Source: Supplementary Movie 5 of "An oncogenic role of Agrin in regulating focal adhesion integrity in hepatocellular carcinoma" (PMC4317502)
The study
The authors deplete the secreted proteoglycan Agrin from human liver cancer cells, or add it back, and test what this does to growth, movement, invasion and focal adhesions.

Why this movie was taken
It is the add-back condition of a three-movie set (control cells, Agrin-depleted cells, Agrin-depleted cells plus soluble Agrin). MHCC-LM3 cells depleted of Agrin and expressing paxillin-GFP (green; paxillin is a focal adhesion component) were treated with 10 µg/ml soluble Agrin for 1 day, trypsinized and plated on fibronectin-coated dishes. Live confocal imaging began 3 h after plating, for 7 min at 1 min intervals. It is a single panel: green fluorescence over a grey transmitted-light image. The caption says black arrows indicate focal adhesions, but none are evident in the two frames checked. No clock or scale bar is visible in those frames.

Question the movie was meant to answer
In Agrin-depleted cells given soluble Agrin, how is paxillin-GFP arranged, and does its arrangement change over several minutes?

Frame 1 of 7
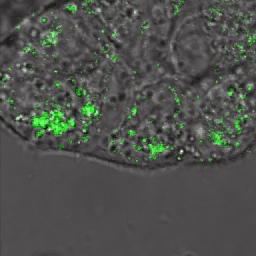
These are human liver cancer cells gripping fibronectin about 3 h after plating. Integrins bind the fibronectin, and inside the cell they recruit paxillin, talin, FAK and other proteins into focal adhesions that link to actin. In spreading cells, small adhesions typically form behind the leading edge, then either dissolve within minutes or mature under myosin pull into elongated plaques. Agrin, a secreted heparan sulfate proteoglycan best known for clustering receptors at the nerve-muscle synapse, can act from outside the cell. Giving soluble Agrin to depleted cells therefore tests whether the extracellular protein is enough to restore paxillin organisation.

At the start, the cells sit in a tight group with a smooth, gently curved free margin and no broad lamellipodium, so protrusion there looks modest. Paxillin-GFP is unevenly distributed: one cell holds a large, irregular patch with a smaller one beside it, its neighbours have smaller patches, and fine puncta are scattered elsewhere. The main patches lie in granular cytoplasm a little inside the free margin, and few look like radial plaques. They could be clustered adhesions, but vesicle-associated or aggregated paxillin-GFP is also possible, especially as nuclei and granules in view suggest a focal plane above the substrate. Whether they turn over cannot be judged yet.

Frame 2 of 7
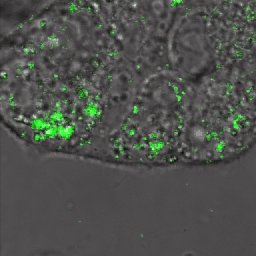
Within a minute, paxillin-GFP regroups inside the large patch, and the patch as a whole shifts slightly toward the free margin, which creeps outward by an even smaller amount. The broad, irregular patch resolves into denser lumps that remain connected, and its compact neighbour keeps its brightness but slides by about a fifth of its width. Near the upper left nucleus, a smaller patch loses about half its signal, though the granular cytoplasm beneath it remains.

Adhesions fixed to fibronectin usually stay put while their proteins exchange, growing or shrinking in place. Lumps that shift among cytoplasmic granules fit better with paxillin-GFP on or between mobile organelles, or in loose aggregates, though remodelling of clustered adhesions is not excluded. The granules and nuclear outlines also look different, so a small focus change could account for some of the dimming and regrouping. One interval cannot establish adhesion turnover, or attribute the change to Agrin.

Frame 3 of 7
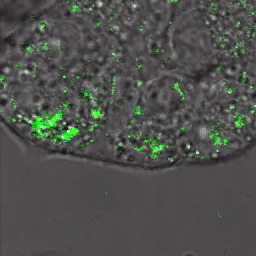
Paxillin-GFP keeps rearranging inside a cell whose margin barely advances. In the brightest cell, the lumps have separated into two elongated bands with a granule-filled gap between them. The compact patch beside them also changes: it shrinks by about a third and slides roughly a third of its width, away from the bands and slightly toward the margin. Clusters that persist while shifting bodily fit slow jostling of paxillin-bearing organelles or aggregates better than wholesale adhesion disassembly. Remodelling of grouped adhesions, or a focus change that trims an outline, could also contribute.

A thin, straight line of paxillin-GFP now stands out beside the smooth cytoplasm to the right of that cluster, where there were only faint dots. Its shape would suit a narrow adhesion aligned with an actin bundle, but a moving vesicle smeared by the scan is also possible; persistence would help separate them. The free margin bulges slightly outward below the middle cell, with no paxillin-GFP plaques at the bulge, so this small movement shows no visible link to new adhesions.

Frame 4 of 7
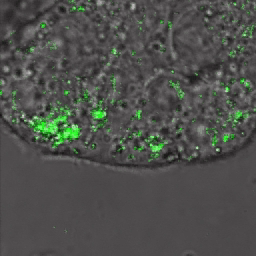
The main paxillin-GFP cluster again rearranges without dispersing. Its two bands now join at their lower ends, while a granule-filled gap remains between their upper parts. The compact patch beside it widens again and barely moves, and the middle cell's patch regroups around dark granules. Coalescing and separating within one region still fits material packed between moving organelles, though clustered adhesions changing shape, or a small focus shift, remain possible. The patch beside the upper left nucleus has now almost gone, so its loss since the start is lasting, whether by dispersal or by leaving the focal plane.

The straight line of paxillin-GFP survives in the same place at about the same strength, though its lower part is weaker. That weakens the idea of a passing vesicle smeared by the scan and modestly favours something anchored, perhaps a narrow adhesion or paxillin along an actin bundle. A short streak beside the middle nucleus also persists, so some paxillin-GFP structures hold position while the large cluster reorganises.

The free margin draws in slightly beside the rightmost cell and the earlier bulge flattens. No adhesion plaques appear or vanish there.

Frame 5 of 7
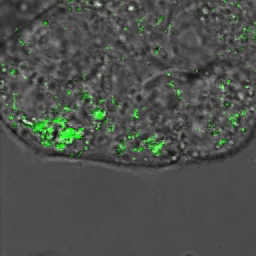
Paxillin-GFP in the brightest cell separates again into two main masses without leaving its region. The mass nearer the compact patch becomes larger and more solid, the other breaks into lumps, and a narrow arc curves over a dark gap between them, probably an organelle that excludes the protein. The cluster as a whole becomes no denser, and the compact patch stays in place; this again fits paxillin packed around shifting organelles or in aggregates, though clustered adhesions changing shape cannot be excluded.

The rightmost cell changes in the other direction: its patches lose about a third of their paxillin-GFP signal in this minute, while the brightest cluster keeps its signal, so bleaching alone does not explain it. The straight line has also largely faded, leaving a short remnant near its lower end, and the streak beside the middle nucleus thins into separate dots. Loss in place could be adhesion disassembly, which typically takes minutes, but the boundary near the upper right nucleus also blurs, so a focus shift could explain much of it. The case for a stable adhesion is therefore weaker than it seemed.

The free margin barely moves, so this reorganisation still proceeds without visible spreading.

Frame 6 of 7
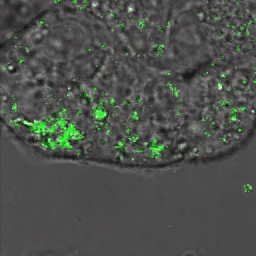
Paxillin-GFP in the brightest cell loosens and reconnects, undoing much of the last minute's separation into two masses. The solid mass opens into an irregular branching network joined to its neighbour, the dark gap between them closes, and another gap opens nearer the free margin. A cluster that divides and rejoins this quickly within the same region still fits paxillin-bearing aggregates or organelles jostled by the cytoplasm, better than adhesions growing steadily under tension. The compact patch beside it again holds its place, so the movement is local. The rightmost cell's patches stay dim, so their loss was not a one-frame flicker.

The streak beside the middle nucleus, which had split into dots, is more continuous again. Its earlier thinning therefore probably reflected focus or weak signal more than adhesion disassembly, especially as the upper left nuclear outline also sharpens now.

The free margin scarcely advances and gains no obvious adhesion plaques. A speckled signal also appears off the cells, probably on drifting material, so isolated puncta alone cannot be taken as adhesions.

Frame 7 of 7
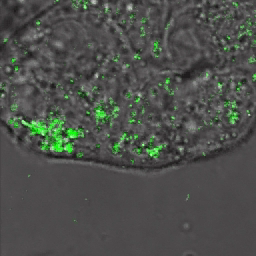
Paxillin-GFP in the brightest cell breaks up and regroups again within the same region: a dense lump now stands apart on the side facing the compact patch, and other lumps gather nearer the free margin. At the cluster's other end, paxillin-GFP now extends along a short refractile rod, a vesicle chain or organelle perhaps. The compact patch loosens into a core with scattered satellites, while the middle cell's patch keeps its place and dims slightly. This again suggests local rearrangement, probably of aggregates or paxillin-bearing organelles. The upper rim of the upper left nucleus stays visible, so no large focus jump explains the change, though small drift may contribute.

The streak beside the middle nucleus is broken once more and has shifted, which leaves its identity open. The free margin draws in beside the rightmost cell and edges outward below the middle one, without new plaques at either site.

Over the whole sequence, paxillin-GFP clusters persist while their internal pattern changes each minute. The brightest cluster spreads and moves toward the margin, the compact patch slides most of its own width, and the rightmost cell dims by about two fifths. The middle cell's patch is the steadiest. No clear cycle of adhesion assembly and disassembly is visible, and this movie alone cannot show whether Agrin restored the arrangement.

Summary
Cells grip fibronectin through integrins, which recruit paxillin and other proteins into adhesions linked to actin; adhesions that bear load usually stay fixed to the dish while proteins exchange through them. These Agrin-depleted liver cancer cells, given soluble Agrin, were followed from 0 to 6 min, starting 3 h after plating. They stayed in a tight group without broad lamellipodia. Paxillin-GFP sat mostly in irregular clusters within granular cytoplasm. In the brightest cell, the broad patch formed two bands by 2 min, joined at 3 min, separated into two masses at 4 min, opened into a network at 5 min and regrouped at 6 min; overall it covered roughly 45% more area by the end. The compact patch beside it was not fixed: it slid about three quarters of its own width, mostly in the first 3 min, and loosened at 6 min. The middle cell's patch kept its place. A patch by the upper left nucleus was almost gone by 3 min, and the rightmost cell lost about two fifths of its signal, mostly between 3 and 4 min. A straight line appeared at 2 min, held at 3 min and had mostly faded by 4 min. Small edge movements added up to a slight advance by the brightest cell and a larger withdrawal by the rightmost one. No new plaques appeared at either edge.

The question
The movie answers this partly. Paxillin-GFP is arranged as uneven clusters and scattered puncta, with few elongated structures. The internal pattern of the clusters changes within minutes; some clusters hold position, others shift or fade. Frames 1, 3, 4, 5 and 7 show this. The movie does not show clearly whether these clusters are focal adhesions: many lie among granules, the focus may drift, and no black arrows appear in any frame. In the Agrin-depleted companion, arrows mark broad paxillin-GFP masses at the ends of a single elongated cell, and those keep their outlines from minute to minute better than the brightest cluster here. The line in frames 3 and 4 could be one narrow adhesion coming and going, but focus could also explain it. In fibroblasts, paxillin adhesions at the cell base are mostly under 0.2 square micrometres and last under ten minutes (PMC3136503), so six minutes could catch such an event but not establish a rate. Adhesion turnover is unresolved. Rescue by Agrin cannot be judged either: the control movie as supplied shows no visible fluorescence, and the depleted one shows one cell of a different shape.

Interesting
First, the brightest cluster moves about a quarter of its width toward the free margin as the margin there advances slightly, while the compact patch slides mainly sideways. Internal material may be carried with the cytoplasm, or grouped adhesions may be remodelling or sliding. The different directions argue against simple movement of the whole cell; I favour carriage with low to moderate confidence. TIRF imaging with organelle and vinculin markers would separate them.

Second, the margin advances beside one cell and withdraws beside another while a mark on the dish stays put, so stage drift does not explain it. The withdrawing cell is also the one that loses paxillin-GFP signal. Contraction could release adhesions there, or the cell could be lifting out of the focal plane. I am sure of the movement and the dimming, unsure of the cause; focus-locked confocal stacks with traction-force measurement and myosin inhibition would test it.

Third, a streak beside the middle nucleus recurs through most frames, breaking up by frame 7. It could mark a cell contact, actin bundle or perinuclear membrane; its identity is very uncertain. Confocal stacks with membrane, actin and Golgi markers, plus endogenous paxillin staining to check for overexpression effects, would help.

